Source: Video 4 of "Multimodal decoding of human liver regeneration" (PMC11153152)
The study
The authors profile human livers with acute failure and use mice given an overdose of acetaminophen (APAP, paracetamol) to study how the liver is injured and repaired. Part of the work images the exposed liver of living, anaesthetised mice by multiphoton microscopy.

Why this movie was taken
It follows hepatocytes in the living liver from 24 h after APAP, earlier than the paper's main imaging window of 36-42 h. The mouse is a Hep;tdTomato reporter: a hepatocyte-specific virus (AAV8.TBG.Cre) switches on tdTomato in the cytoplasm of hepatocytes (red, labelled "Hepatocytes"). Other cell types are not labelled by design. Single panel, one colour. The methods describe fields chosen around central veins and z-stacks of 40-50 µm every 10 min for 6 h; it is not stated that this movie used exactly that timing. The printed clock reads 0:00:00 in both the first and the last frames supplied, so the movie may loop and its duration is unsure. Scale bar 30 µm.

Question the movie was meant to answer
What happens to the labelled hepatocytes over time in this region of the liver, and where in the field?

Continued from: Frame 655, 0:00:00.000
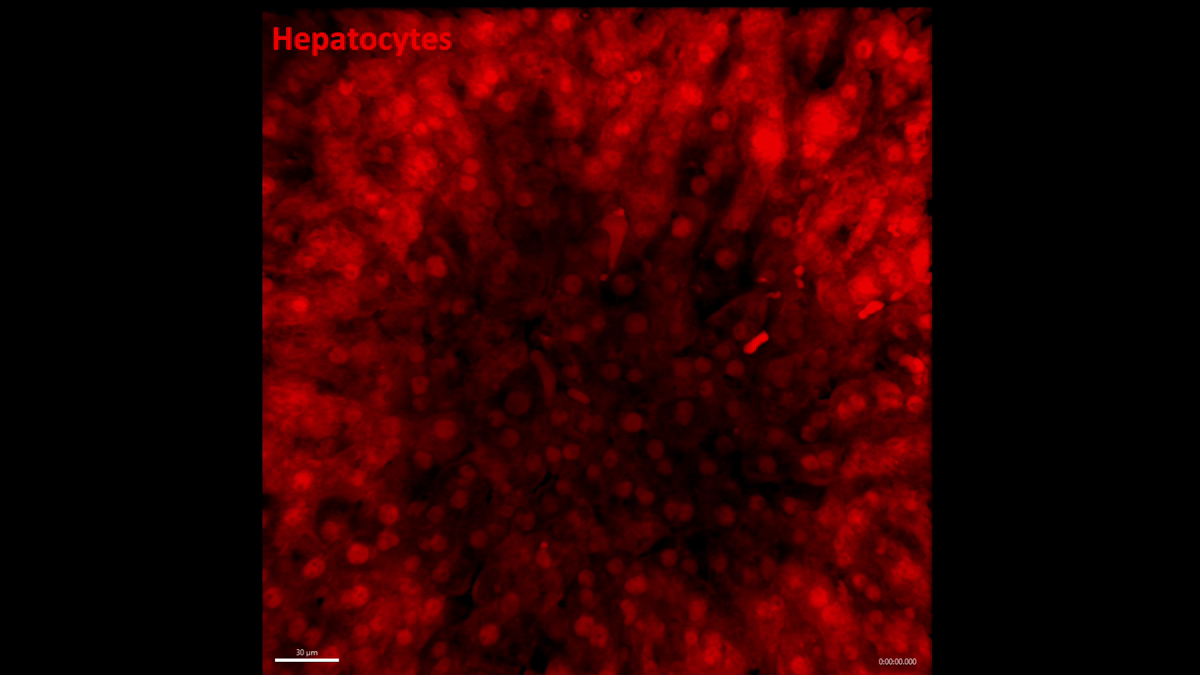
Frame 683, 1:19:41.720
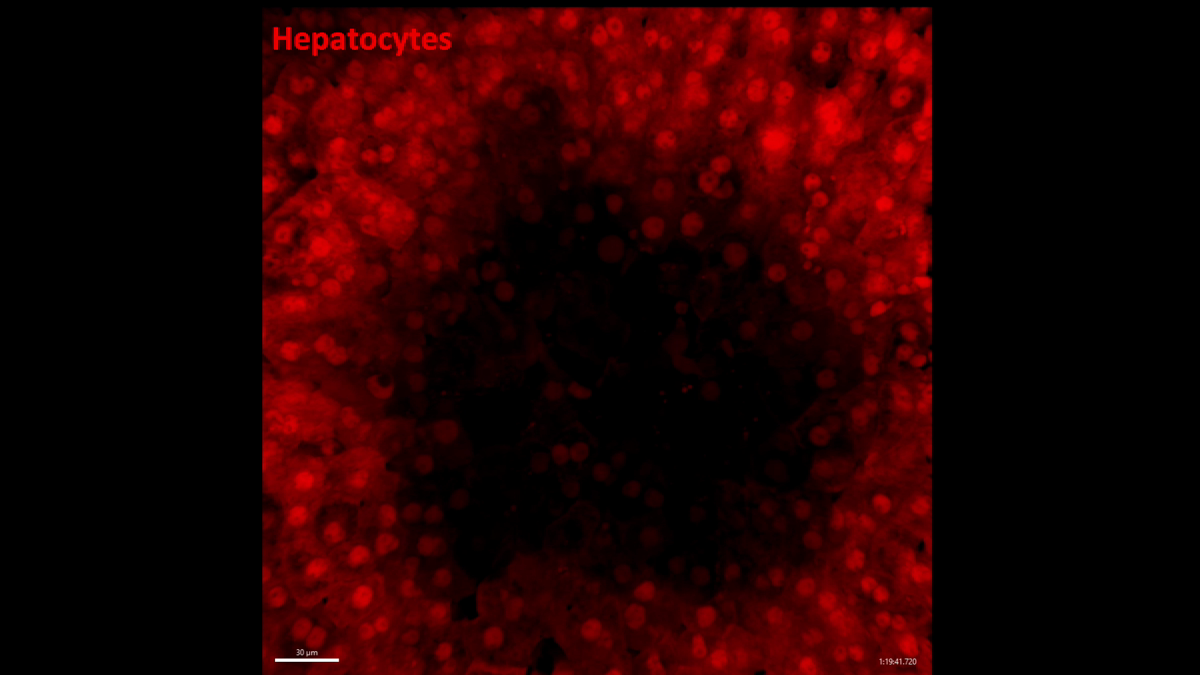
The liver has not healed; the clock has restarted and early hepatocyte loss is replaying. The firmest evidence for leakage is after 0:39, when the same core-edge nuclei hold position while the cytoplasm around them keeps darkening to 1:19. Before that, depth is changing: one nucleus of the upper-edge pair is only faint at 0:09 and bright by 0:19, just when the bright rod disappears. Focal shift therefore explains the rod's loss better than clearance.

In the upper border, two nuclei sit beside a dark pocket among hepatocytes that still hold tdTomato, and a crescent appears there by 1:09. This may be one hepatocyte failing ahead of its neighbours, with the crescent a fragment, or a phagocyte carrying label; a vessel space is also possible.

One dim nucleus is about 13 µm wide, against 10 µm for the pair, probably reflecting the polyploidy common in mouse hepatocytes, though swelling would also enlarge it. Border cells do not advance.

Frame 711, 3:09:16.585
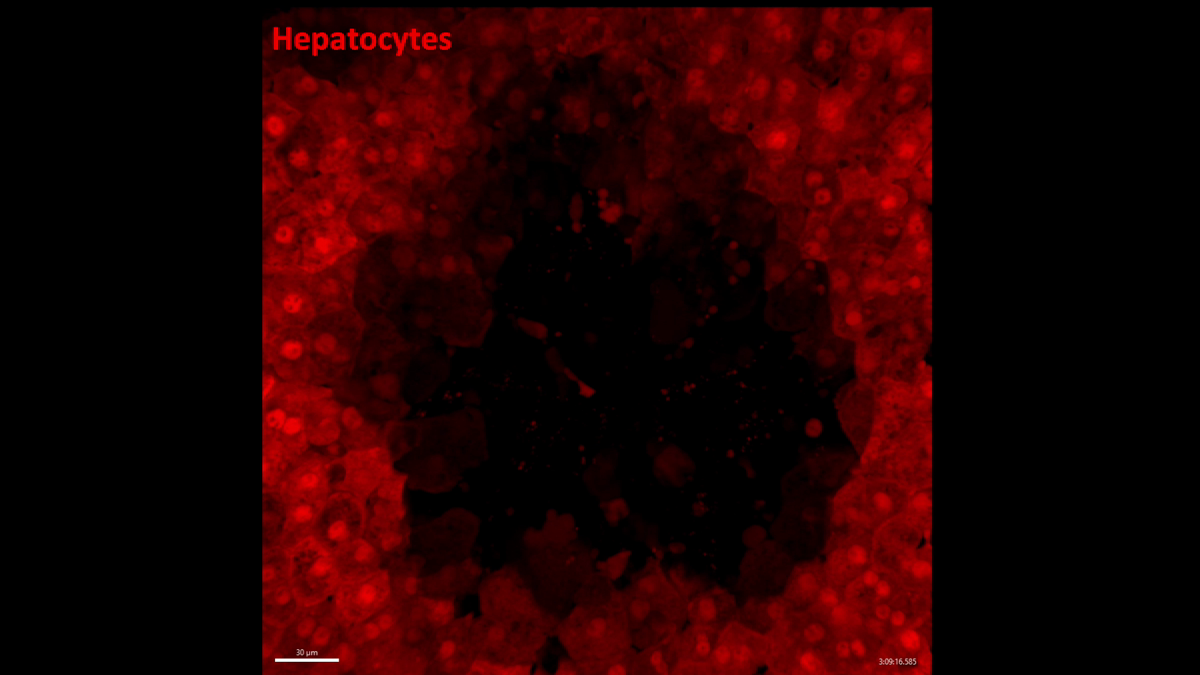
The necrotic core is losing its last hepatocyte nuclei and filling with labelled remnants. Two hepatocyte-sized bodies stand out in the upper core at 2:09, one of them faintly present from 1:49. That one spreads from about 270 to 440 µm² in profile by 2:29 while its label thins by about a third, then is only a faint outline at 2:39 and gone by 2:49; the other dims more slowly. Swelling that dilutes the contents before rupture, as in oncotic necrosis, would fit. The border looks the same from 2:09 to 2:29, so a plane change does not readily explain the enlargement, although the plane does shift by 2:39 and may have hastened the final loss.

At the upper core edge, a tapered labelled body at 2:09 becomes rounded with small spheres by 2:29, consistent with a dying hepatocyte retracting and blebbing.

The core rod, which had looked like inert debris, is blunt to 2:29, triangular at 2:39 and thinly tailed by 3:09, with its bright end almost fixed. The 2:39 outline may reflect the focal shift, but the tail appears after it. That weakens the inert-debris reading; the rod may be an anchored phagocyte changing shape, although a second object could supply the tail. Rim hepatocytes still do not advance.

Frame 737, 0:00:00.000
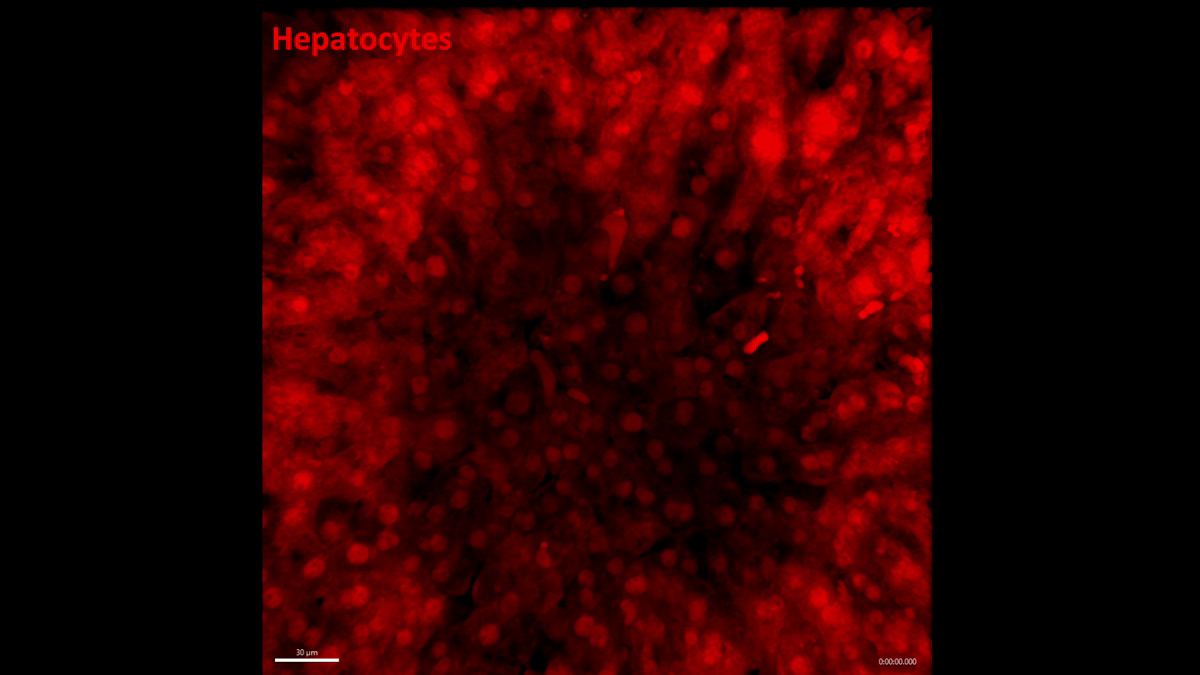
The liver has not recovered: the clock restarted at 0:00 after the replayed late phase, in which hepatocytes were still failing while some labelled bodies moved among their remains.

In the dim tissue above the core, an elongated body brightens by 3:29, then thins but stays as a streak in the same place to 4:19. About 20 µm away toward the left, an oval body grows clear between 3:39 and 3:49 and stays to 4:09. Both are present together, so they are two objects. Nothing here shows one travelling between the two places; the oval body may be an arriving phagocyte, a shrunken hepatocyte or a focal-plane visitor.

The core rod's thin tail at 3:09 is lost by 3:29 while its bright end barely moves, consistent with a retracting cell process or a second object leaving. The neighbouring wedge has already turned by 3:49. The rounded cluster and most of the bright border hold position meanwhile, so tissue drift alone is unlikely. Border hepatocytes do not advance.

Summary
In the liver lobule, hepatocytes rich in CYP2E1, normally those around the central vein, turn acetaminophen into NAPQI, which damages mitochondria and kills them by necrosis. Here hepatocytes in a broad core were already dim at 0:00. By about 1:20 their cytoplasm had lost most of its remaining tdTomato, while many round nuclei stayed labelled in place. This fits soluble protein escaping through failed plasma membranes. Most nuclei faded by about 2:00-2:40, leaving puncta and fragments by 3:00. Meanwhile injury spread outward: the upper margin dimmed gradually from about 1:00 and held roughly a third of its starting signal by 2:30. From 2:40 to 4:19 at least ten dim rim hepatocytes emptied one by one or in small groups, mostly within 10-20 min each, while brighter neighbours kept their label behind sharp cell borders. Some had bulged smooth, bleb-like lobes toward the core. The liver never recovered: the refilled core is the same recording of 4 h 19 min, looping about twenty-two times in the file.

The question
Largely answered for what happens and where. Labelled hepatocytes in the core lose tdTomato and then recognisable nuclei, and the loss widens into the inner rim, most along the upper and left margins. Hepatocytes farther out persist, especially to the right and lower left. Frames at 0:00, 1:29 and 4:19 show this best, with 3:39-4:19 showing late losses at the rim. No inward advance or closure is visible. Bleaching does not explain it, because the right and lower-left borders do not fade. In the study's companion 36-42 h recording, imaged about every 10 min, hepatocytes keep their label and the gaps shrink; its other 24 h recording, captioned as centrilobular necrosis, darkens as this one does. Loss of label in one colour still cannot prove death, and the central vein is unmarked here, so pericentral necrosis is probable. Depth changes in the first 30 min and one clear focal shift between 2:29 and 2:39 prevent reliable counts of lost nuclei; the upper-margin dimming before that shift and the late rim losses after it do not depend on it.

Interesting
First, core nuclei keep tdTomato after their cytoplasm has dimmed. In the low pair at 1:29 nuclei hold about 60% of their signal and cytoplasm about a seventh. Nuclei are normally brighter than cytoplasm with this reporter, so the rising ratio, not bright nuclei alone, is the evidence. Nuclear retention may delay release after the membrane fails. I am fairly confident of the order, less of the cause; a membrane-impermeant DNA dye with full z-stacks would time rupture.

Second, adjacent hepatocytes differ sharply, and some hold a dim level, or bleb, before vanishing in a single step, such as the right-rim and lower-margin cells lost between 4:09 and 4:19. Swelling, blebbing and rupture are the known course of oncotic necrosis (PMC3513597). Individual NAPQI load or mitochondrial state could set the time of rupture. Confidence is fairly high that the losses are single-cell, since neighbours do not change, and low for what sets their timing. Imaging mitochondrial potential with a second, membrane-bound label, then staining the same field for CYP2E1 and APAP adducts, would test it.

Third, two labelled bodies in the core change shape and come closer, from about 36 to 20 µm between 3:19 and 4:19, while nearby debris hardly moves. They may be phagocytes carrying hepatocyte material; neutrophils and monocyte-derived cells are known to occupy centrilobular necrosis at 24 h (PMC5451509). Confidence in movement is fairly high, in identity low. Neutrophil and macrophage reporters, spectral checks for autofluorescence and phagocyte depletion would distinguish these possibilities.

